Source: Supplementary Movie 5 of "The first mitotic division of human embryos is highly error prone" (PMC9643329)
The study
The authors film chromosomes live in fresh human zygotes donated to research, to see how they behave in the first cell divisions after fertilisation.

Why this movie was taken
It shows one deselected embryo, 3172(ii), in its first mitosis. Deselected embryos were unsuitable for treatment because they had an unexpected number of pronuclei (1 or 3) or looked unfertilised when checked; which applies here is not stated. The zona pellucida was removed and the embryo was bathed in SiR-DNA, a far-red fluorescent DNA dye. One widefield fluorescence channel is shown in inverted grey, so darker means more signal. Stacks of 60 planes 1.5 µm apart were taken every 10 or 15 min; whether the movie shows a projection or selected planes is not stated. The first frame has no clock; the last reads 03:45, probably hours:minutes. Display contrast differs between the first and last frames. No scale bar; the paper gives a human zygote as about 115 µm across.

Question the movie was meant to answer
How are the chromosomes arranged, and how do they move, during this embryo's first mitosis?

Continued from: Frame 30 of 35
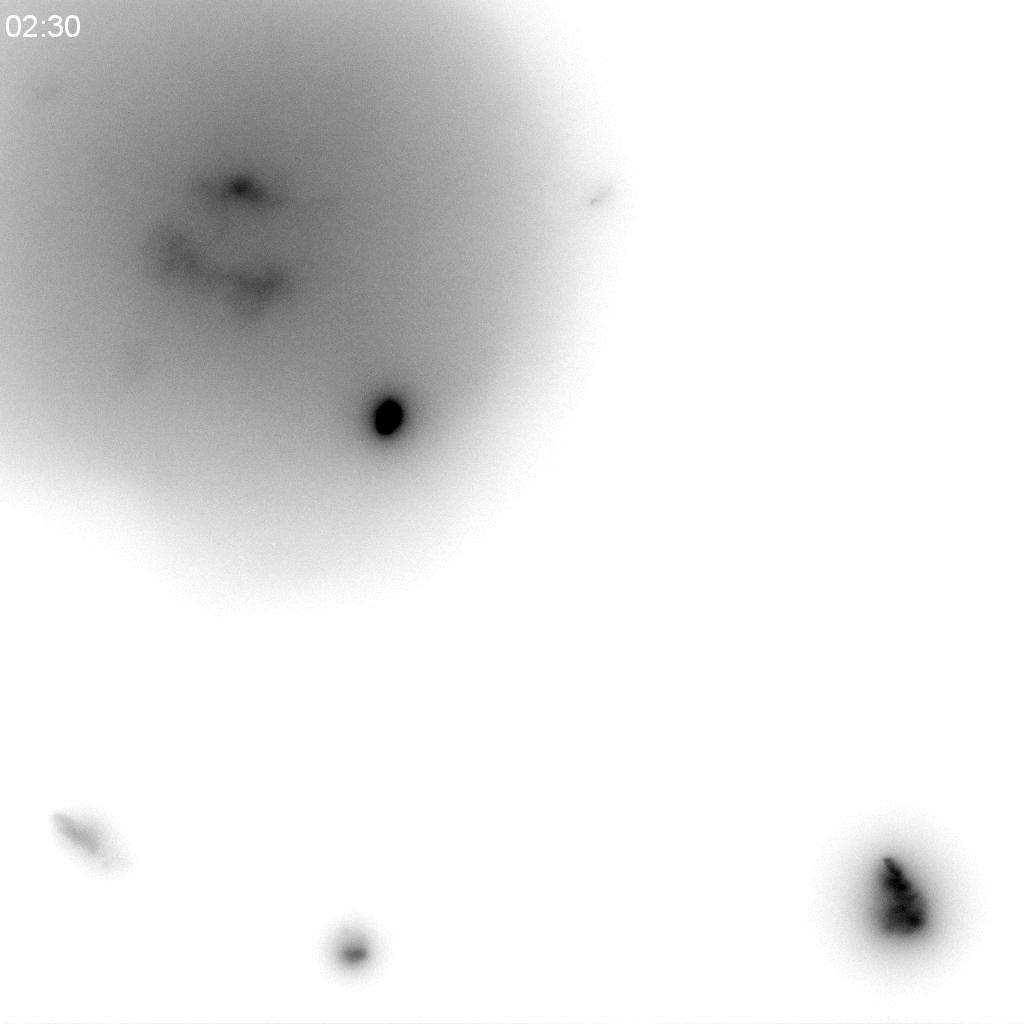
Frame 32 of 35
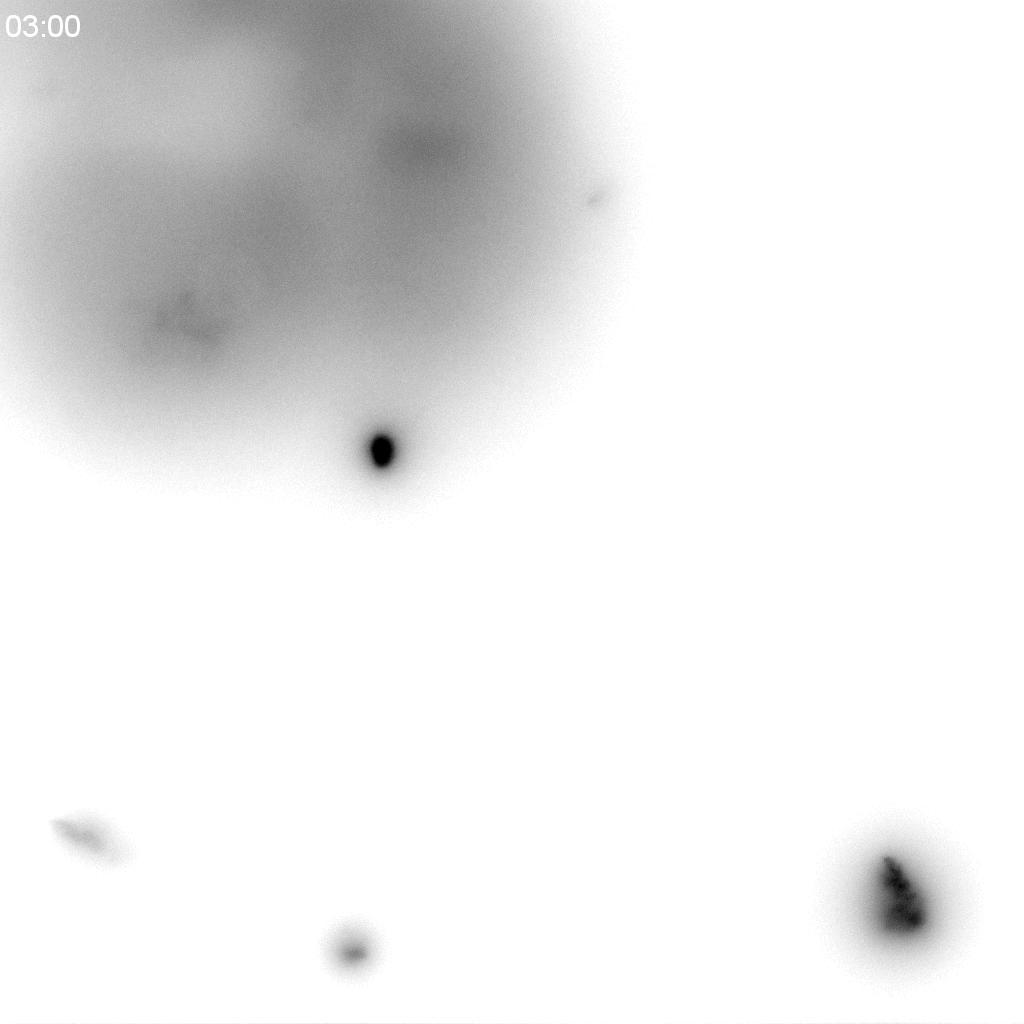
The zygote carries its chromosomes further apart and begins cytokinesis, probably cleaving into more than two parts. By 02:45 three separate masses lie roughly 25 to 37 µm apart and the chromatin bridge is no longer visible, which fits anaphase B, when spindles elongate and push their poles apart. This strengthens the case for segregation in more than two directions and corrects my suggestion that most of the movement was over by 02:15. Two independent spindles would make four sets, but a fourth is not resolved, so two sets may lie together or one may be out of focus; a tripolar spindle would leave exactly three. The masses cannot be matched one to one between frames, because the cell also turns or reshapes.

Cleavage is visible already at 02:45, as a notch in the margin and a faint pale band near the polar body. By 03:00 the notch is a broad cleft between cytoplasmic lobes, probably where an actomyosin ring has drawn the membrane inward, and the second band has deepened between the two lobes that stay in view. Each of these lobes holds one hazy mass, now about 53 µm apart; darker cytoplasm across the cleft may hold the third, but it runs out of view. The margin indented at 02:30 is smooth again, so that furrow has moved or relaxed. The compact DNA body now sits in its own small bulge at the margin, as a polar body would. Fading of the masses could mean decondensation as nuclei re-form, or simply loss of focus.

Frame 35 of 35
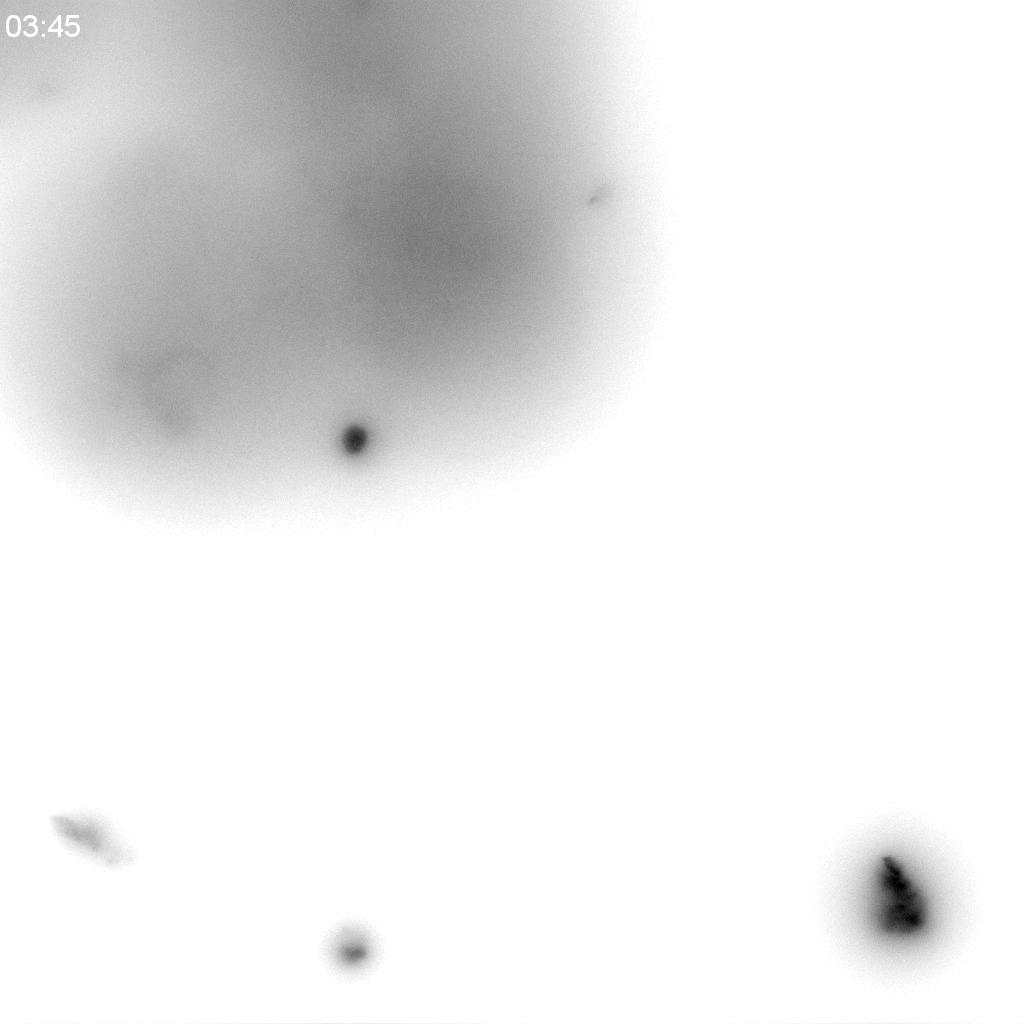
The embryo is probably leaving mitosis, with its separated chromosomes loosening into interphase nuclei while cytokinesis continues. In the lobe nearer the open side of the cleft, the clumped mass shifts about 12 µm toward the cell margin, mostly by 03:15, and by 03:45 has become a faint, incomplete ring roughly 15 µm across. That fits chromatin decondensing inside a re-forming nuclear envelope, although a loose ring of chromosomes or several small nuclei could look alike. The mass in the other lobe spreads into a broad haze, too blurred to tell nucleus from cytoplasm.

Both masses shift in a similar direction and stay about 50 to 55 µm apart, so spindle elongation has probably ended and the embryo is turning or reshaping. The polar body fades too, so dimming alone does not prove decondensation.

The pale cleft persists and now opens to the margin, supporting real cleavage. The band between the two visible lobes becomes shallower, either because the lobes overlap as they turn or because that furrow is relaxing. The third mass is not resolved beyond the cleft, so the number of complete daughter cells is not shown. The chromosomes went in more than two directions, by two overlapping spindles as the paper's legend has it or by one tripolar spindle.

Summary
A zygote must gather the parental genomes, hold them until chromosomes attach and align, then separate sister chromatids and cleave between the sets. This human zygote probably kept its chromatin in or between pronuclei, as a T-shaped mass near the cell centre, through the unclocked frames. At 00:00 two clumps merged into one mass, likely marking envelope breakdown and prometaphase. By 00:15 the chromosomes formed a dense ridge with a fainter fan, which turned and became a four-cornered star by 01:45. The mass loosened at 02:00, probably at anaphase onset, and opened into a compact mass and a crescent by 02:15. The crescent thickened into two bridged clumps by 02:30, and three separate masses were visible by 02:45. The margin indented at 02:30, and clefts appeared elsewhere at 02:45 and deepened by 03:00. By 03:45 one mass had become a faint ring, perhaps a re-forming nucleus. The spindle, envelopes and membrane were unlabelled, so their roles are inferred.

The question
The movie answers partly. The chromosomes gather into one mass at 00:00 and form a ridge with a fan, then a star, rather than a simple straight plate (frames 21 to 27, 00:15 to 01:45). They then separate into three masses (02:15 to 02:45; frame 30, 02:30, shows two still bridged). The paper's legend describes two overlapping spindles. The star fits two crossing plates, and the compact mass with about 43% of the stain fits two overlapping sets facing two diverging ones. The movie alone does not prove this: four sets are never resolved, and one tripolar spindle with unequal shares fits almost as well. A bipolar division with one bent or split set is less likely. For comparison, Supplementary Movie 1 shows one straight plate splitting in two at 02:15, and Supplementary Movie 6 shows two clearly separate spindles. Individual chromosomes cannot be followed, so their alignment and equal sharing remain unknown. Frame 35 (03:45) supports cleavage, but the number of complete daughters is not shown.

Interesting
First, two of the three chromosome masses stay linked by a chromatin bridge at 02:30, while the third is already apart and carries more stain. Two spindles may share one side and diverge on the other, or some chromatids may be attached to two poles. The link is clear, but its cause is a guess. In other mammals parental spindles that fail to align can send whole genomes in different directions (PMC9528162). Imaging microtubules, centrioles and kinetochores in 3D, with parental genomes told apart, would test it.

Second, the cell margin indents at 02:30, while that bridge persists, and is smooth again by 02:45, when a notch and a band appear elsewhere. Competing furrow signals from several pole pairs could start a furrow that then relaxes, though cell rotation could mimic this. Several furrows ingressed in a bovine zygote with two distant spindles (PMC8563290). Confidence is low to moderate. Membrane and myosin or RhoA reporters would show whether the furrow regresses.

Third, the T-shaped chromatin before 00:00 is flanked by faint paler zones that largely vanish as the chromosomes gather. They could be pronuclei, perhaps three, which would explain why this embryo was deselected and why its spindle was abnormal. Confidence is low because the zones are barely above the haze. Brightfield images of the pronuclei, or parental haplotyping of the daughters, would settle the count.

